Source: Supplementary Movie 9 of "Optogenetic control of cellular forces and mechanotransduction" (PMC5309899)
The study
The authors build light-controlled tools that move the catalytic domain of a RhoA activator (ARHGEF11) within MDCK epithelial cells, and measure cell mechanics. The domain is fused to CRY2-mCherry (optoGEF-RhoA); blue light makes CRY2 bind its partner CIBN, and the binding reverses in the dark.

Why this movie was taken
It tests the version with CIBN anchored to mitochondria (mito-CIBN-GFP), in a monolayer described as confluent and transiently transfected with both constructs, so not every cell need express them. Both panels are bright field; no fluorescence is shown. Left: cells alone. Right: the same field with red arrows for local velocity, from image-correlation analysis (PIV) of images 40 s apart; its printed clock reads 20 s later than the left one. The cyan dashed square marks the area given blue light from t = 0, one pulse every 20 s for 5 min. Left clock runs from -100 s to 280 s. White bar 20 µm; red bar 10 µm/min.

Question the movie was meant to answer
Does local illumination change how cells move, inside or outside the square, and if so when and in which direction?

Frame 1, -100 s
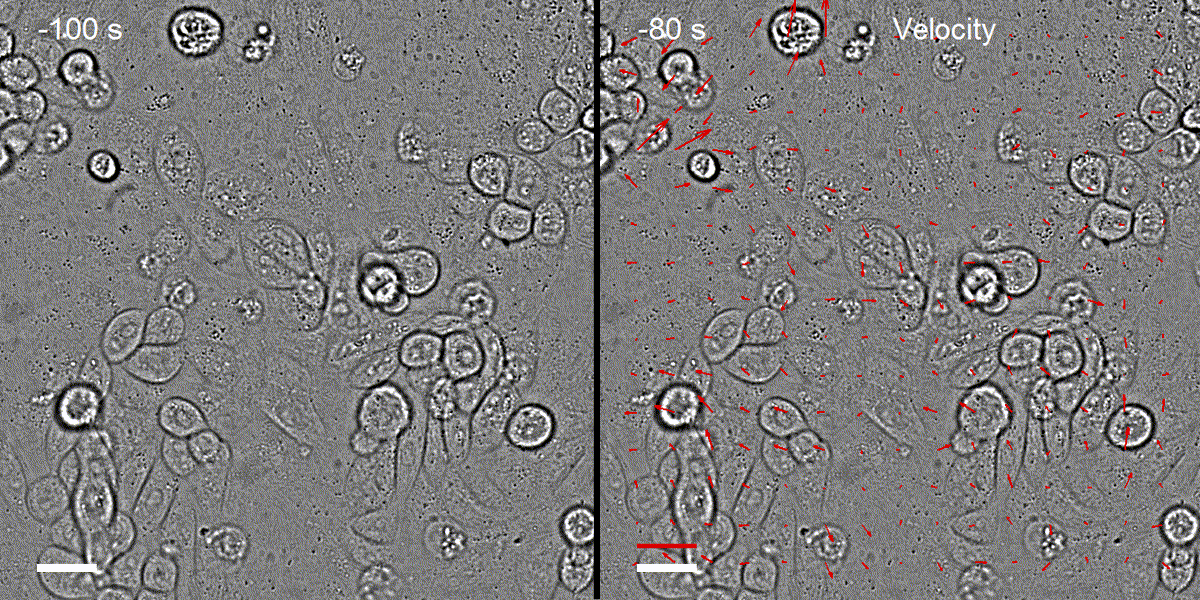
These MDCK epithelial cells balance actomyosin pull against adhesion to their neighbours and substrate. In epithelia generally, RhoA at the cell cortex sets much of that pull: active RhoA drives myosin II through ROCK and actin assembly through formins, and junctions pass the tension between cells. In the dark, the ARHGEF11 catalytic domain should be mostly cytosolic, with some able to reach RhoA at the membrane. Blue light should draw it onto mitochondria. If that depletes it from the cortex, expressing cells should relax and tenser neighbours could stretch them, giving outward motion; if the captured domain stays active where RhoA can reach it, the result could differ. Bright field shows neither which cells express the constructs nor where the domain is.

At this point, before light, the layer is mechanically uneven but has no common direction of flow. Thin, spread cells with faint borders and granular cytoplasm lie among compact, thick-edged clusters. Some highly refractile round cells are probably mitotic, dying or loosely attached. Central arrows head toward the lower right in some cells and the upper left in others. Read against the red bar they mean about 1–3 µm/min, but the cells behind them shift only about 0.1 µm in 40 s, so the drawn lengths overstate speed roughly eightfold or more and only their directions are useful. The longest arrows, at the upper-left cluster and the round cell at the top, may reflect loose cells shifting. This is the baseline for any light response.

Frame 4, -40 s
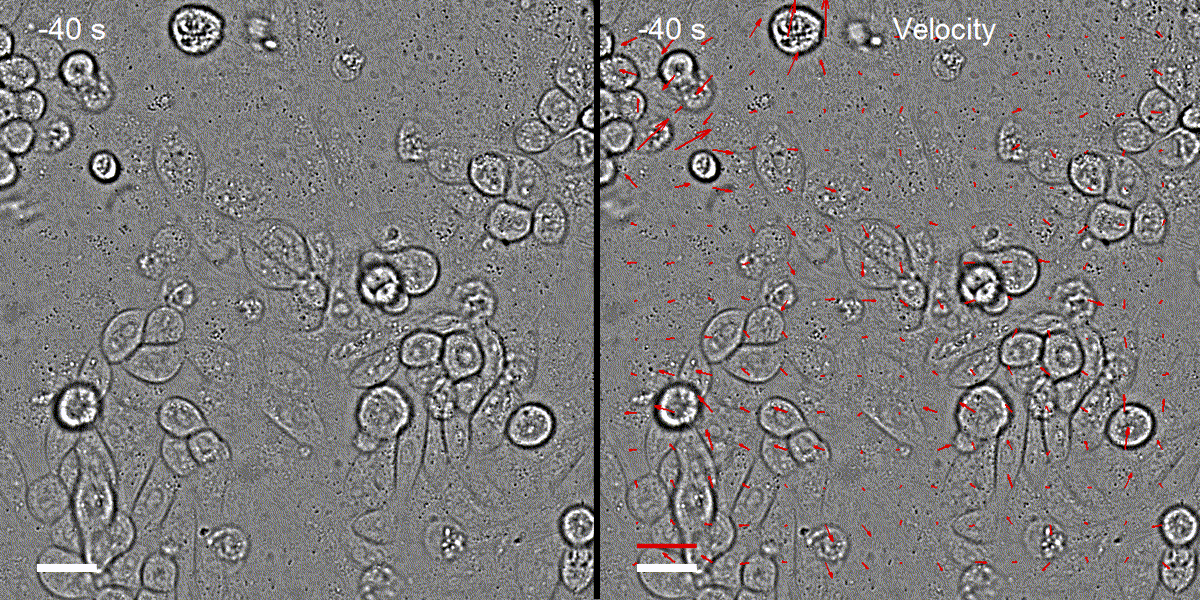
In the dark, the layer stays close to mechanical balance: neighbouring cells pull on one another, but no imbalance drives visible collective movement over this minute. The three-cell cluster left of centre, the compact group right of centre and the spread cells between them keep nearly the same positions, outlines and contacts, shifting by no more than about 0.2 µm. Ongoing myosin pulling and actin turnover probably continue beneath these steady shapes, without a net force change large enough to move them. The refractile round cell at lower left is one exception: it has begun to creep away from the centre by a few tenths of a micrometre, so it drifts on its own before any light. Below it, a bright cell edge becomes less distinct, possibly a small local shape change or a shift in focus.

The arrows are the same set as at the start, although their printed time has advanced, so they give no independent evidence of sustained flow. Any light response should be judged against this nearly still baseline.

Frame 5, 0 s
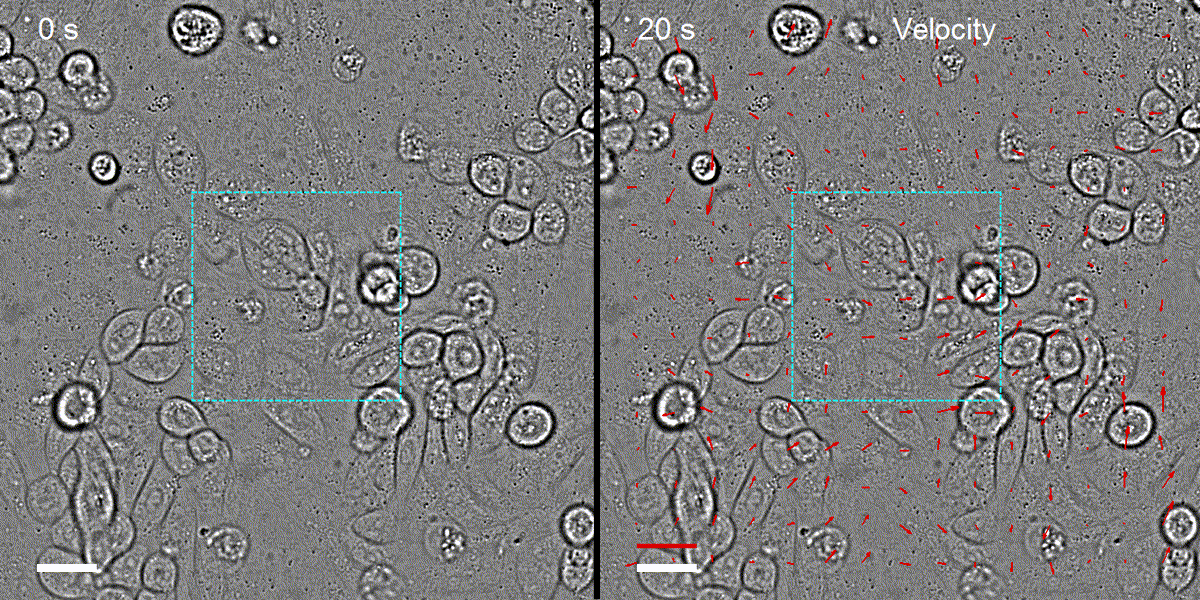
Light has only just reached the cells in the square, and the tissue keeps its dark-state balance. The oval cell and its smaller neighbours inside the square, the three-cell cluster beside it and the compact group on the other side hold their positions, outlines and contacts. That fits the expected order of events: CRY2 usually binds CIBN within seconds, but changes in RhoA, then myosin and actin, generally need tens of seconds to shift force enough to move cells.

The velocities do reorient. Along the side of the square near the compact group, several now point outward, and the large round cell at that corner reverses from inward to outward. A few cells on the opposite side also point outward. These arrows cannot be a light response, though: despite a printed clock of 20 s, they match the small shifts of the cells between the -60 and 0 s images, in the dark. Those shifts are only about 0.1–0.2 µm for most cells and produce no net spreading of the square, and the upper-left loose cells reverse just as strongly. The refractile round cell at lower left keeps its own outward drift. This is therefore the last dark baseline, and shows how far velocities fluctuate without light.

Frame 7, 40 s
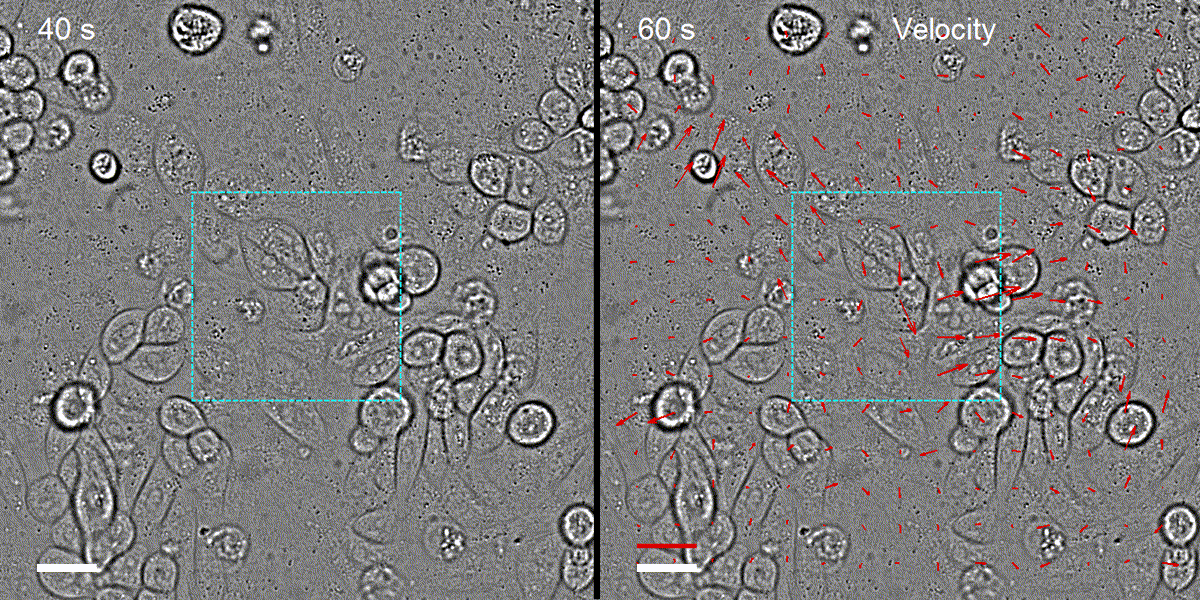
The illuminated cells now appear to be yielding to their surroundings, as expected if they have lost some contractility. The velocities shown match the first 40 s of light, and they pull apart across the square: cells by the refractile round cell and the compact group head outward to the right most clearly, while those at the upper-left corner and just beyond head outward to the upper left more weakly. The small cell beneath the oval cell heads to the lower right. The refractile cell and its spread neighbour have moved about 0.4–0.6 µm, roughly 0.7–0.9 µm/min, against about 0.15–0.25 µm/min in the dark. This is the first net spreading of the square, by about half a percent.

Probably mitochondria have captured enough of the RhoA activator to lower cortical RhoA and myosin pull, letting tenser neighbours stretch the expressing cells. The response is patchy, weak along the lower edge, perhaps from uneven expression. Outlines have barely changed shape so far. The loose upper-left cells reverse again, so their velocities remain unreliable.

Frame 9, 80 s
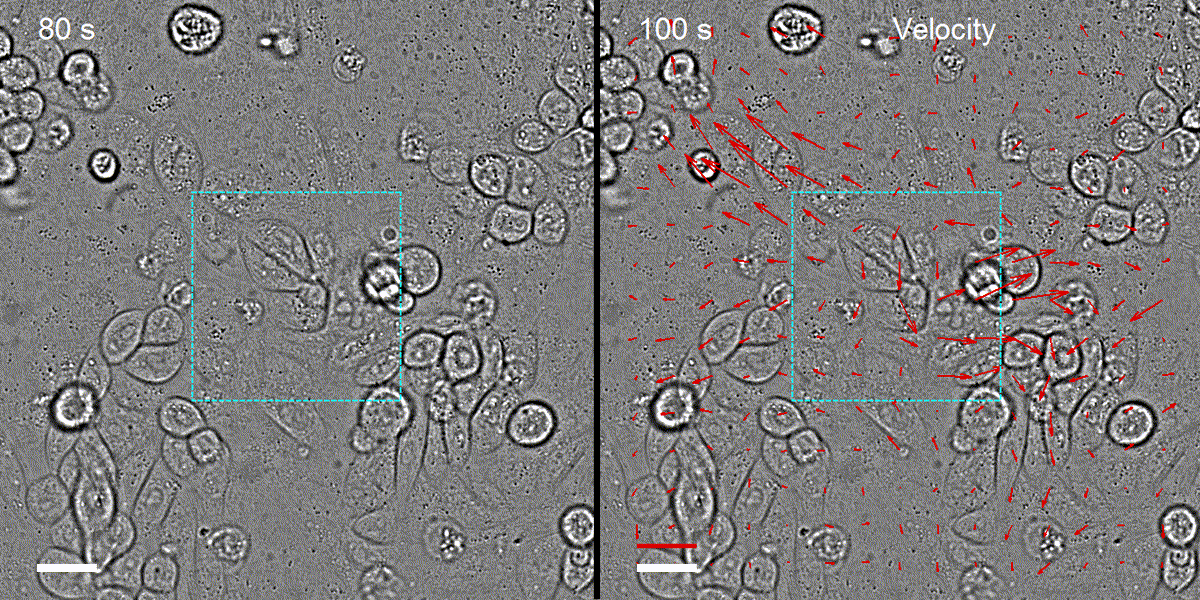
The relaxation seems to be spreading mechanically. Cells beyond the upper-left corner now head away from the square, the large granular one by about 0.65 µm in 40 s (near 1 µm/min), and on the opposite side the refractile cell pair keeps heading outward, with velocities in the compact group turning downward. Even the three-cell cluster now drifts slightly outward. The upper-left side thus joins strongly about 40 s after the side by the refractile pair, and the square spreads faster than in the first interval. These upper-left cells lie outside the lit area, so unless they extend into it or receive stray light, their own myosin pull, no longer matched by the illuminated cells, probably retracts them while junctions draw the weakened cells after them.

Inside the square, a diagonal line now crosses the oval cell where only a faint boundary lay before, and a faint outline appears beside the small cell below it. The small cell's nucleus and its contact with the oval cell have shifted down by about half a micrometre. These cells may be deforming or their overlapping edges shifting; a focus change could also sharpen such lines. The lower edge remains weak.

The persistence supports a light response. The longest arrows still overstate it, so I trust their shared direction rather than their length.

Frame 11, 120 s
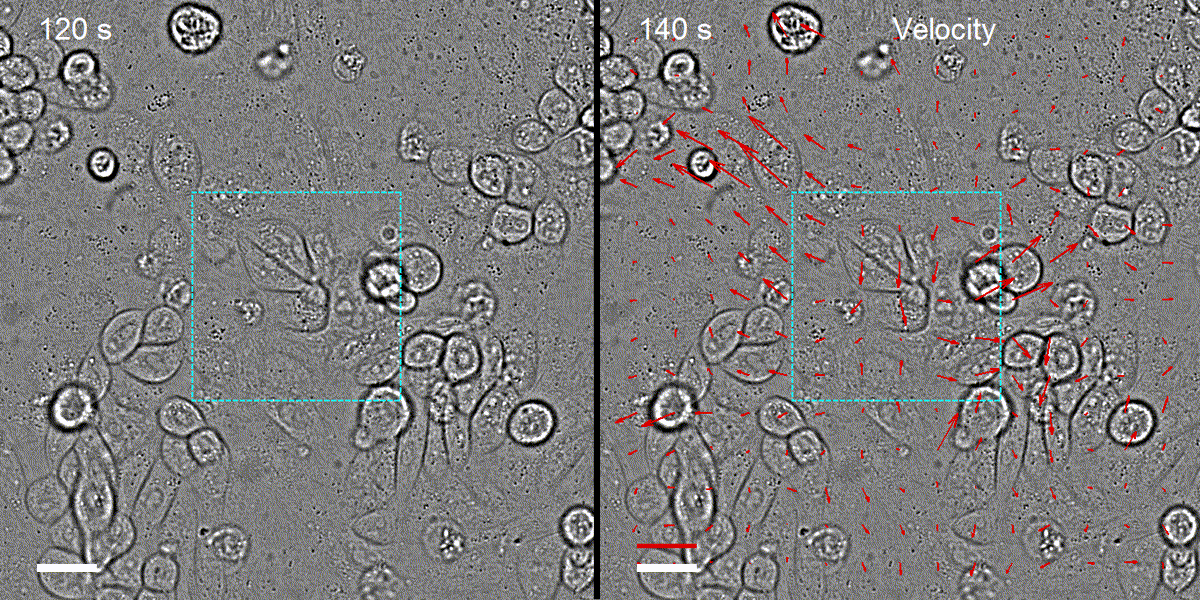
The illuminated cells keep yielding outward, but the flow is no longer growing everywhere. That fits a new force balance: if mitochondria still hold the activator, contractility stays low, and the neighbours' pull is increasingly opposed by stretched cells, adhesions and viscous drag. Beyond the upper-left corner, velocities remain long and outward. The refractile pair now heads more to the upper right, and flow into the compact group has weakened. The three-cell cluster still drifts outward.

Inside the square, the lines across and at the base of the oval cell are sharper, while some faint spread-cell borders fade. The lines may be folds or shifting cell overlaps, and the fading could be cells thinning as they stretch, though focus may contribute. The oval cell and the small cell below still have downward velocities.

The lower edge remains an exception: beside the large round corner cell, velocities point up toward the square. The relaxation is therefore not a uniform expansion, probably reflecting uneven expression and attachment.

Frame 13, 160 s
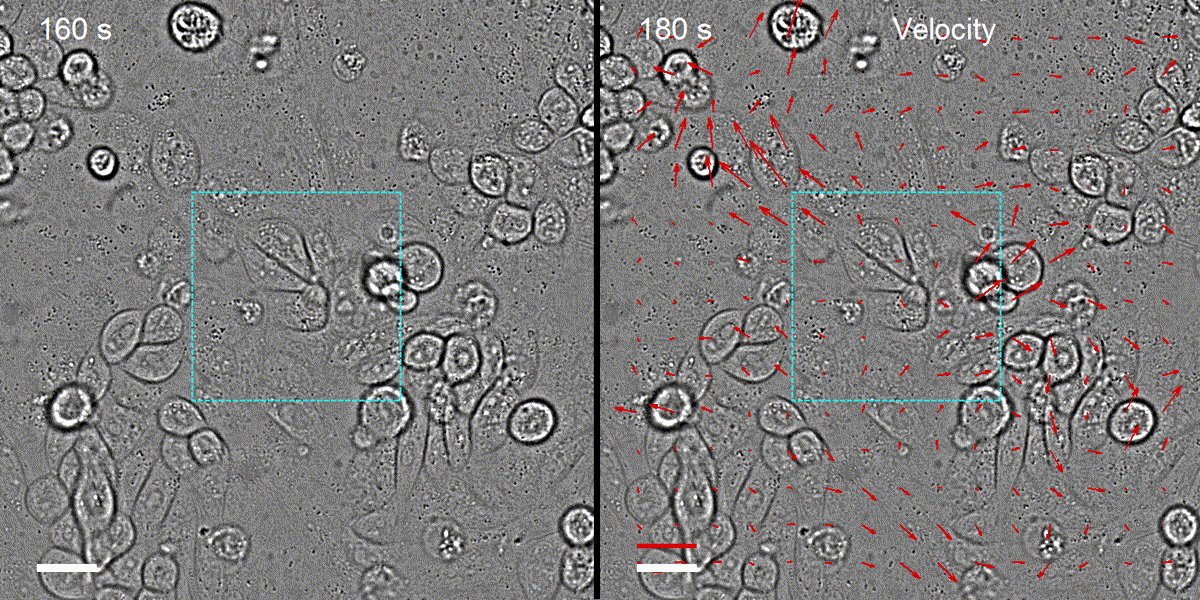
The illuminated cells near the centre seem to be settling toward a new force balance even though the light pulses continue. The oval cell and the small cell below it have lost their downward motion, and typical speeds inside the square fall to about half, close to the dark level. If mitochondria are still holding the activator, low contractility can persist without continued motion: stretched cytoskeleton, junctions and adhesions would come to resist the neighbours' pull. The sharp lines across and at the base of the oval cell persist and the diagonal one is still darkening, which favours a real fold or overlap over a passing focus change.

The edges have not settled. Beyond the upper-left corner, cells keep almost the same pace, about 1 µm/min, and turn more upward, while the refractile pair still heads to the upper right. The square as a whole therefore goes on spreading at nearly the previous rate, with its margins moving and its middle quiet. Well below the square, arrows on unlit spread cells point to the lower right, but these cells move only 0.1–0.2 µm, within the dark fluctuation, so that motion is doubtful. The inward velocities beside the large round corner cell have largely gone.

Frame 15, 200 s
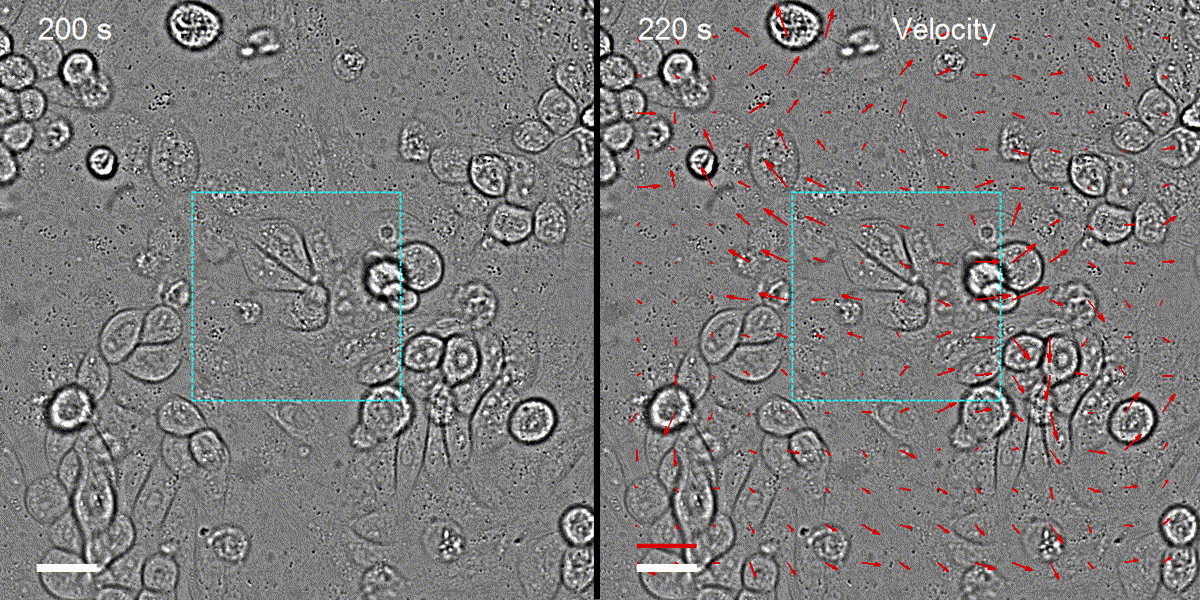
The illuminated region is still yielding outward, but the strongest motion has shifted sides. Spread cells in the left part of the square, including around the small granular cell, now head outward to the left. The flow continues across the border to the small bright cell above the three-cell cluster; both cells shift by 0.3–0.4 µm in 40 s, roughly 0.5–0.6 µm/min. On the opposite side, the refractile pair still heads outward to the right, more slowly, so the square keeps spreading as fast as before. Beyond the upper-left corner, flow remains outward but has slowed to about half.

If the activator is still held on mitochondria, contractility probably stays low while the surrounding pull finds the least-resisting cells in turn, as adhesions yield at different times. The oval cell hardly moves, its lines now fully dark, while the three-cell cluster continues its slow outward creep at about 0.2–0.3 µm/min. Velocities in the compact group are mixed, and motion well below the square stays near the dark level. Light pulses continue, so none of this slowing can yet be read as recovery.

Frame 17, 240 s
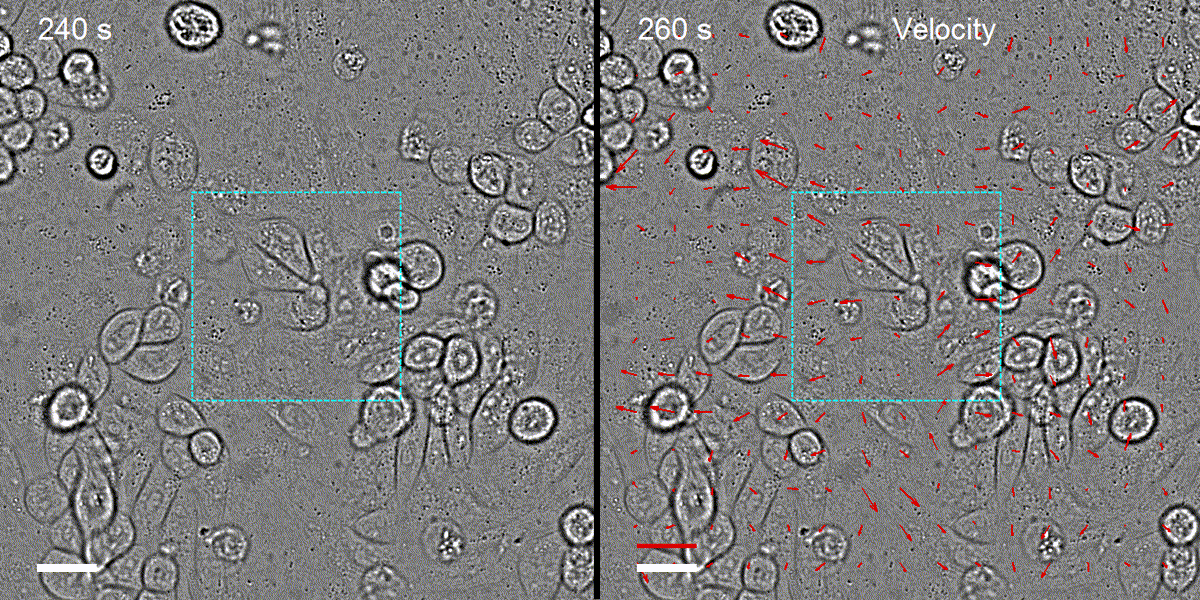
The illuminated cells are still yielding, as expected if force keeps passing from cell to cell through junctions and adhesions. The leftward flow in the left part of the square persists around the small granular cell at about 0.3 µm/min. The three-cell cluster beyond it creeps outward too, but at the slow pace it has kept since about 80 s, so it is not newly recruited. The refractile round cell farther out also moves left, yet it was drifting that way before light and cannot count as a response. Below the square, arrows on spread cells point to the lower right, but the cells shift by only about 0.1 µm. Opposite directions on the two sides argue against simple whole-field drift.

Probably low contractility in the square leaves neighbours' tension unbalanced, with the far cells following slowly as adhesions give way. The refractile pair still heads outward, and velocities in the compact group remain mixed. Beyond the upper-left corner, flow turns from upward-left to nearly leftward.

A separate event is the rounding of an unlit cell just below the square. Its margin had been thickening slowly; since 220 s it has lost its angular outline and become round and thick-edged. It may be entering mitosis or losing adhesion, and one such cell cannot be tied to the light. The square shows no overall inward return.

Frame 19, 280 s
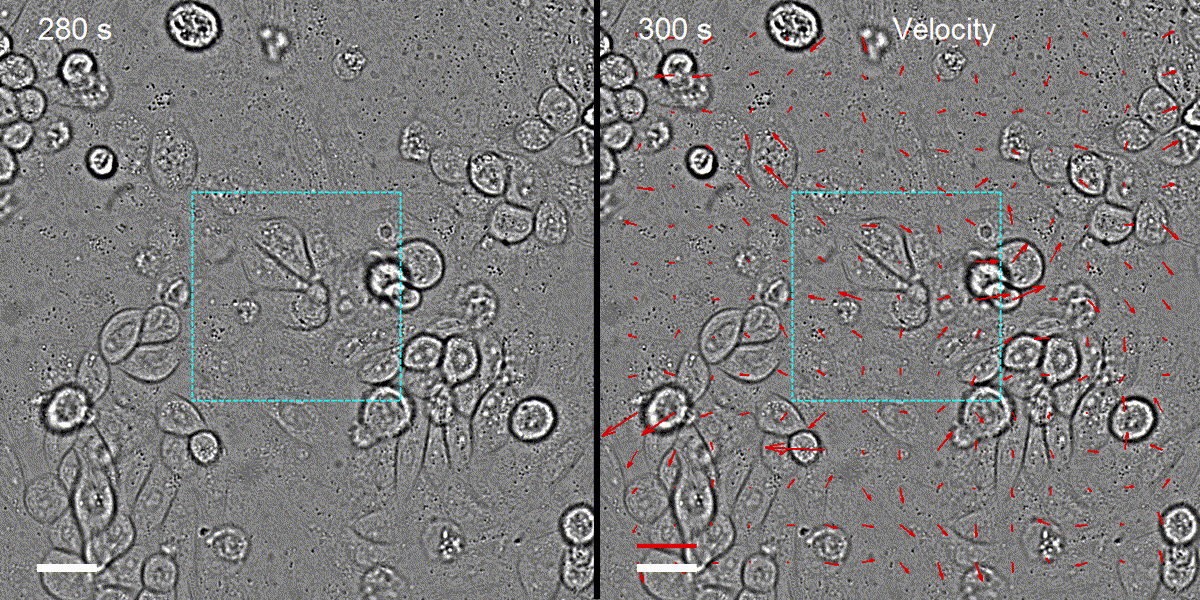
The illuminated cells are still giving way as the last pulses arrive, but more slowly: the square spreads at about half its peak rate. At the edge nearest the compact group, the refractile pair still heads outward, its bright cell at about 0.5 µm/min and slightly faster than in the interval before, while the small granular cell opposite keeps heading left. Beyond the upper-left corner, flow is outward and upward again. The three-cell cluster goes on creeping outward at about 0.2–0.3 µm/min, although its arrows look short. Probably adhesions and viscous drag dissipate the force with distance and increasingly oppose it near the square.

The longest arrows, on the round cells at lower left and just below the square, are poor evidence of tissue flow: the first has drifted since before the light, and the second is still rounding up, so its edge moves while its body stays in place.

Overall, a patchy outward bias persists without a common inward return. That fits mitochondrial capture lowering RhoA-driven contractility, although neither is measured here. The movie ends before darkness could test recovery.

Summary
MDCK cells pull on one another through RhoA-driven actomyosin, junctions and adhesions, so weakening one region should let its neighbours draw it outward. Before light, up to and including the velocities shown at 0 s, cells moved only about 0.15 µm/min with no net spreading. Over the first 40 s of light, the refractile pair and spread cells at the edge nearest the compact group moved outward at up to 0.9 µm/min. By 80 s cells beyond the upper-left corner followed at about 1 µm/min. The middle of the square quietened around 160 s while its margins kept moving; leftward motion strengthened by 200 s, and the three-cell cluster crept outward throughout. Spreading slowed to about half its peak by 280 s. The square widened by roughly 3–4% in area, nearly all along one axis, from the refractile pair to the small granular cell. Net displacements were 2–3 µm for the refractile pair and the large cell beyond the upper-left corner; the drawn arrows, read against their bar, overstate speed roughly tenfold. Probably mitochondria captured the activator and lowered cortical contractility, but neither was measured here.

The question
Largely answered for direction and timing. Illumination is followed by outward motion inside and just outside the square, to the right at one edge and to the left and upper left on the other. Onset falls within the first 40 s, seen in the 40 s frame; the outward arrows at 0 s describe the preceding dark interval and are not a hint of it. The 80 and 120 s frames show it best, against -100 and 0 s, and no common inward return occurs by 280 s. Spreading is centred on or near the square in nearly every lit interval and absent in the dark, which argues against whole-field drift. The cause is supported by the study's companion movies: the activator appears on mitochondria by 20 s, and traction of a lit cell falls over the next minutes while an unlit cell stays steady. Membrane recruitment of the same activator draws cells inward instead. However, the flow here is uneven, some round cells drifted before light, and this is one field without a non-expressing control. Reversibility remains untested.

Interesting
The oval cell in the square changes shape lastingly: from about 60–80 s a diagonal line sharpens, reaching full strength by 160–200 s, and converges with its edge where it meets the small cell below. That contact and the small cell's nucleus shift down by about 1 µm while the small cell's lower edge ends almost where it began. This could be a fold or retracting overlap, or even local contraction, which would complicate simple relaxation. The change is clear, its cause uncertain. Membrane and myosin markers with z-stacks would help.

The spreading is strongly one-directional and its fastest sites change, from the refractile side to the upper left and then the left. Adhesions may yield in turn, tension may be anisotropic, or expression may be mosaic; companion movies do show cells that capture little activator. I am moderately unsure. Repeats with mCherry and GFP maps, traction force and paxillin imaging could separate these.

Just below the square, an unlit angular cell thickens its margin from about 80–120 s and becomes round between 220 and 240 s. It may be entering mitosis, detaching or losing tension from its neighbours. The rounding is clear, any link to light doubtful. A DNA marker, longer imaging and dark controls would tell.

